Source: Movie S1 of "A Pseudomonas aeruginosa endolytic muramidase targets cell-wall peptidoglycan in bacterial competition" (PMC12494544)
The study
The authors examine the product of the Pseudomonas aeruginosa gene PA0989, a protein of previously unknown function with an N-terminal signal peptide. They produce it in Escherichia coli from an IPTG-inducible plasmid and ask what it does to the cells that make it, and whether it matters when P. aeruginosa lives alongside other bacteria.

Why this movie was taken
It is the control of a pair. The cells are E. coli BL21(DE3) pLysS carrying the empty vector, so they do not make the PA0989 protein; the companion movie shows cells carrying the expression plasmid. Cells sit on an LB agarose pad with 1 mM IPTG. Single panel, greyscale, no fluorescent marker; imaged on a Nikon Ti2-E inverted microscope with a 100x-class oil phase-contrast (Ph3) objective, so the rod-shaped cells look dark on a grey background. One image every 30 s for 30 min; the yellow clock printed in the frame runs from 0 to 1800 sec. The paper gives the temperature as 37 °C in one place and room temperature in another. No scale bar is visible in the frames supplied.

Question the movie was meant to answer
How do the shape, number and integrity of empty-vector cells behave over 30 min on the inducer pad, as a baseline for comparison?

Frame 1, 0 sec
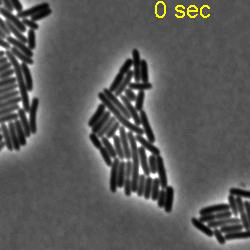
These E. coli cells carry the empty vector, so the inducer should switch on the T7 RNA polymerase encoded by the DE3 prophage without producing any PA0989 protein. The pLysS plasmid makes T7 lysozyme, which restrains that polymerase. It can also cut peptidoglycan, but normally stays in the cytoplasm, away from the wall. Each cell's peptidoglycan holds its rod shape against turgor. In E. coli generally, MreB-guided synthesis lengthens the side wall, and FtsZ-directed synthesis builds the septum that splits the cell in two. The control asks whether inducer, vector and pad alone disturb this balance, so that any rounding, bulging or lysis in the companion movie can be attributed to PA0989.

At time zero the cells look intact: a central microcolony of roughly 40 rods lies between two others cut off by the field edge. Earlier multiplication on the pad is the likely origin of these groups. Sister cells would then account for the side-by-side stacks, packed mostly in one layer and pushed into differently oriented patches, although deposited cells can also clump. Widths are uniform while lengths range from short rods to a few long, gently bent ones, as expected of an unsynchronised population. I see no spheres, bulges or emptied ghosts; the paler interior cells and bright gaps are probably phase-contrast effects of close packing, not lost cytoplasm. Growth itself cannot be judged from one frame.

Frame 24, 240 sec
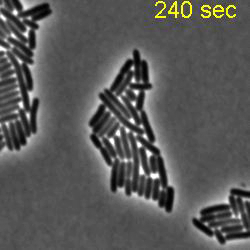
The empty-vector cells hold their shape and envelope integrity over these four minutes but show no measurable growth. The same rods keep the same neighbours, lengths and gentle bends; none divides, bulges or lyses, and the gaps between packed cells neither widen nor close. The paler interior cells also stay unchanged, which supports reading their paleness as a packing effect rather than progressive loss of cytoplasm.

Four minutes is too short to expect many divisions, but E. coli doubling every 20–30 minutes in warm LB would lengthen by roughly 10–15%, enough to push the microcolony visibly outward. Its outline does not expand, so these cells are probably growing slowly or pausing. Room temperature, adjustment to the pad, or the burden of making T7 RNA polymerase could each contribute; this movie cannot separate them. Intact rods therefore show early tolerance of inducer and pad, not yet active wall synthesis.

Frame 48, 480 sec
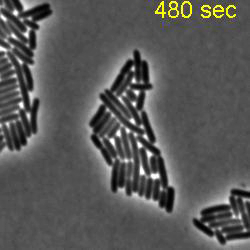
The empty-vector cells remain intact and still do not measurably grow, now eight minutes into the recording. No cell divides, swells or loses its dense cytoplasm, and apart from drift shared by all three colonies nearly every rod keeps its place.

One contact begins to yield. On the central colony's flank a short rod lies end to end with a longer edge rod. Over the last two to three minutes the short rod pivots about five degrees, swinging its pole inward, and the cleft between the two poles starts to open. They were already distinct cells at time zero, so this is not a new division. They may be sisters losing a last connection, or unrelated neighbours losing adhesion.

At a 20–30 minute doubling time, cells would have lengthened by about 20–30% since time zero, so rapid growth is now hard to reconcile with the fixed outline. A prolonged lag or slow growth at room temperature remains likely, but unchanged shape alone does not show that the cells are metabolically active, or that IPTG has induced the polymerase.

The envelopes are holding turgor, but with little wall expansion to test them. In E. coli generally, blocking wall synthesis kills growing cells far faster than resting ones, so stability here is a less demanding test than stability during rapid elongation.

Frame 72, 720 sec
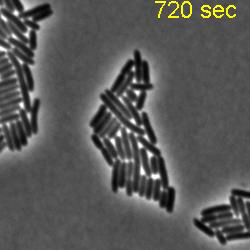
Two neighbouring empty-vector cells part on the central colony's flank, while the rest of the population stays static at twelve minutes. The short rod swings a further six or seven degrees inward and then stops, and the long edge rod beyond it slides lengthwise in the opposite direction by about a fifth of a cell width. A clear gap now separates their poles. Neither rod lengthens, so growth is not pushing them apart; a released adhesive contact, a settling pad or the last link between sister poles giving way are all possible. In E. coli generally, periplasmic amidases cut the wall that joins sisters, a late step that needs no elongation, but nothing here reports their activity.

Elsewhere each rod keeps its length and place. The end-to-end pair on the opposite flank shows the same notch between its members, so no septation or separation is evident there.

Slow growth at room temperature now explains this less comfortably than I suggested. Even a two-hour doubling time would have added about 7% to cell mass since time zero, which should be perceptible in the colony outline. The cells are probably in a lag or arrest, with pad adjustment or inducer burden as possible causes.

The continued absence of lysis is informative in this strain. If the inner membrane were breached, T7 lysozyme from pLysS could reach the peptidoglycan and hasten rupture. No cell fades or bursts, so vector, inducer and pad are probably not causing gross membrane damage.

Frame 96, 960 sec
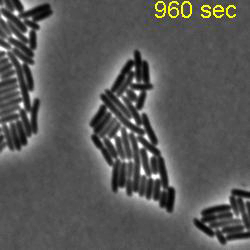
The parted edge rod keeps sliding while the other empty-vector cells stay intact and essentially static at sixteen minutes. It creeps about another fifth of a cell width along its neighbours, away from the short rod it left, and tilts outward by two or three degrees. The short rod now holds its new angle, while the oblique rod just beyond the sliding cell shifts slightly. The edge rod does not lengthen, so this is probably slow passive relaxation of a loosely held edge cell after its contact gave way or as the pad settled. BL21 strains generally lack functional flagella, so swimming is unlikely, and a creep lasting minutes does not resemble it.

Even a two-hour doubling time would lengthen the colony by about 1% in these four minutes, yet its two ends keep their separation. That favours near-arrest over merely slow growth. Besides lag or inducer burden, limited oxygen beneath the coverslip is a possible cause, untested here; elsewhere, E. coli microcolonies between a hard surface and LB agarose grew exponentially for over an hour (PMC4208374), so confinement alone need not stop growth. No cell rounds, divides or empties, so the baseline is still preserved envelopes rather than demonstrated growth.

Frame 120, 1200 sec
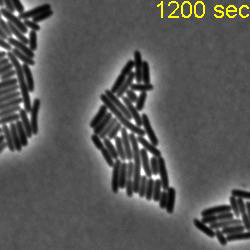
The empty-vector cells stay intact and static through twenty minutes. The edge rod completes its slide in about the first minute of this interval and then holds still, keeping its wide gap from the short rod. A slow creep that ends in a stable position fits passive settling after a contact was lost, rather than continuing motility or sustained growth pressure. Every other rod keeps its length, bend and neighbours, no septum forms or splits, and no cell swells or empties.

A 20-minute doubling time would by now have doubled the biomass, so near-arrest remains the best reading, cause unknown. The cells' steady phase-dark interiors indicate that they retain dense cytoplasm, making gross leakage or lysis unlikely. Phase contrast cannot, however, distinguish a resting live cell from one that has died without losing its contents.

In actively growing T7 strains, IPTG usually yields detectable product within this time, but whether these cells are expressing the polymerase is not visible. The baseline is therefore stable shape, number and integrity, without evidence of vigorous metabolism.

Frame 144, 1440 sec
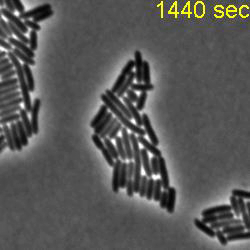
The empty-vector cells remain intact and essentially static at twenty-four minutes. No rod lengthens, divides, bulges or loses its dense cytoplasm, and the notched pair on the central colony's flank has neither deepened its constriction nor separated. The visible parts of all three colonies are equally still, so the cause is probably shared, such as temperature, oxygen, pad conditions or the inducer response, rather than a fault in a few cells.

I earlier offered adjustment to the pad as one explanation, but the colonies' layout weakens it. If these single-layer stacks of sisters grew in place, the cells had already adapted and then slowed before recording began. Clumping of deposited cells as the pad dried could also align rods, and this movie cannot exclude it.

For the comparison, vector, inducer, pad and illumination together cause no visible lysis or rounding over this period, although nearly non-growing cells could hide effects that depend on active wall synthesis.

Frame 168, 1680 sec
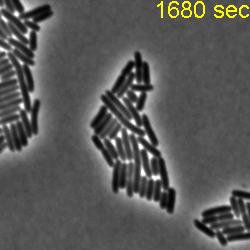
The empty-vector cells stay intact and static through twenty-eight minutes, with every rod keeping its neighbours and dense cytoplasm apart from a slight drift shared by the colonies.

The absence of division now adds something. E. coli cells that stop growing as nutrients run down can still finish divisions already under way, giving smaller cells (PMC4717247). In an unsynchronised population this size, some rods should have started close to division, yet none forms a new septum and the notched pair stays joined. The two flank cells that moved apart earlier were already distinct at time zero, so at most they completed a last separation. Septation is therefore probably stalled along with side-wall growth, as in a sudden energy shortage or marked cooling, or else the cells had already settled into a resting state. The notched pair may also be two finished sisters simply touching.

The rods shorten by no more than about 3%, an amount that a small focus change could explain, and no cytoplasm pulls away from the poles, so strong osmotic stress from a drying pad is unlikely. If the companion cells lyse under matching conditions, PA0989 would be the leading candidate cause.

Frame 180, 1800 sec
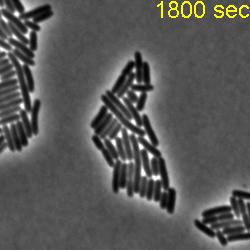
The empty-vector cells end the half hour as they began it: intact, rod-shaped and not measurably growing. In the last two minutes no rod lengthens, divides, bulges or fades, and the notched pair stays joined. Even a two-hour doubling time would have added nearly 20% to cell mass over the recording, so near-arrest still fits best, though its cause and the cells' viability remain unknown.

The baseline is therefore constant cell number, rod shape and dense cytoplasm. An existing peptidoglycan wall can hold its shape passively, so this stability does not demonstrate active wall maintenance. It does change how the companion movie should be read. If cells there lyse while equally static, PA0989 probably acts without needing growth, for example by breaching the membrane or cutting the wall directly. Such lysis would also suggest that cells on these pads can still make protein, unless PA0989 had accumulated before imaging.

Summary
E. coli keeps its rod shape because a peptidoglycan wall contains turgor. Growth requires new side wall, and division requires a septum. These empty-vector cells make no PA0989, so they test only vector, inducer, pad and imaging. At 0 sec a central microcolony of roughly 40 intact rods lay between two partly visible ones, probably formed by earlier growth in place. Through 240 sec the rods kept their lengths, bends and neighbours. Between about 300 and 660 sec a short rod on the central flank pivoted roughly ten degrees away from the edge rod it met end to end. From about 480 to 1020 sec that edge rod slid lengthwise the other way by some two-fifths of a cell width, without lengthening, and then stayed put; an adjoining rod shifted slightly. Through 1440 and 1800 sec no rod visibly formed a new septum, rounded, bulged or lost its dense cytoplasm. The central colony did not expand, though a growth of 1% in its length would have been detectable. The envelopes therefore stayed intact, but the cells were nearly arrested. An existing wall can hold its shape passively, so the movie does not show active wall synthesis, polymerase induction or viability.

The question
Empty-vector cells keep their rod shape, number and visible integrity for 30 min on the inducer pad. The movie answers this clearly for the cells in view: the 0 and 1800 sec frames match rod for rod apart from the local rearrangement on one flank, and no rounding or lysis appears in between. The companion film of PA0989-producing cells shows what loss of integrity looks like: several dark cells there fade to debris, mostly after about 18 min, and some ghosts are present from the start. A lone surviving rod there lengthens by only about 2%, so lysis does not seem to require fast growth. The control only partly serves as a baseline: its cells did not grow, so it cannot show how inducer and vector affect actively growing cells. Phase contrast could also miss small leaks or death without loss of contents. One field gives no measure of variation between replicates.

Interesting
1. All three colonies stay nearly arrested on rich medium. Cooling, low oxygen, inducer burden or a resting state could explain it. The companion cells also barely lengthen, which hints at shared pad or temperature conditions, although their toxic product could slow them too. I am confident of the arrest, not its cause. Pads with and without IPTG, at room temperature and 37 °C, with a vector-free strain and varied aeration, would separate these; transfer to fresh medium would test recovery.

2. Division appears stalled along with elongation: no new septum splits a rod, and the notched pair on the central flank stays joined. This could reflect low energy or cooling, but the pair may be two finished sisters touching, so confidence is moderate to low. Fluorescent FtsZ, a membrane dye and a fluorescent D-amino acid would show whether septa exist and are being built.

3. Two end-to-end neighbours part: the short one pivots first, then the longer one creeps away for about nine minutes and stops. The movement is clear. Passive release from weak adhesion or pad settling is probable; a last wall link between sister poles being cut is possible. Faster imaging with beads in the pad, comparing live and fixed cells and an amidase mutant, would separate these.

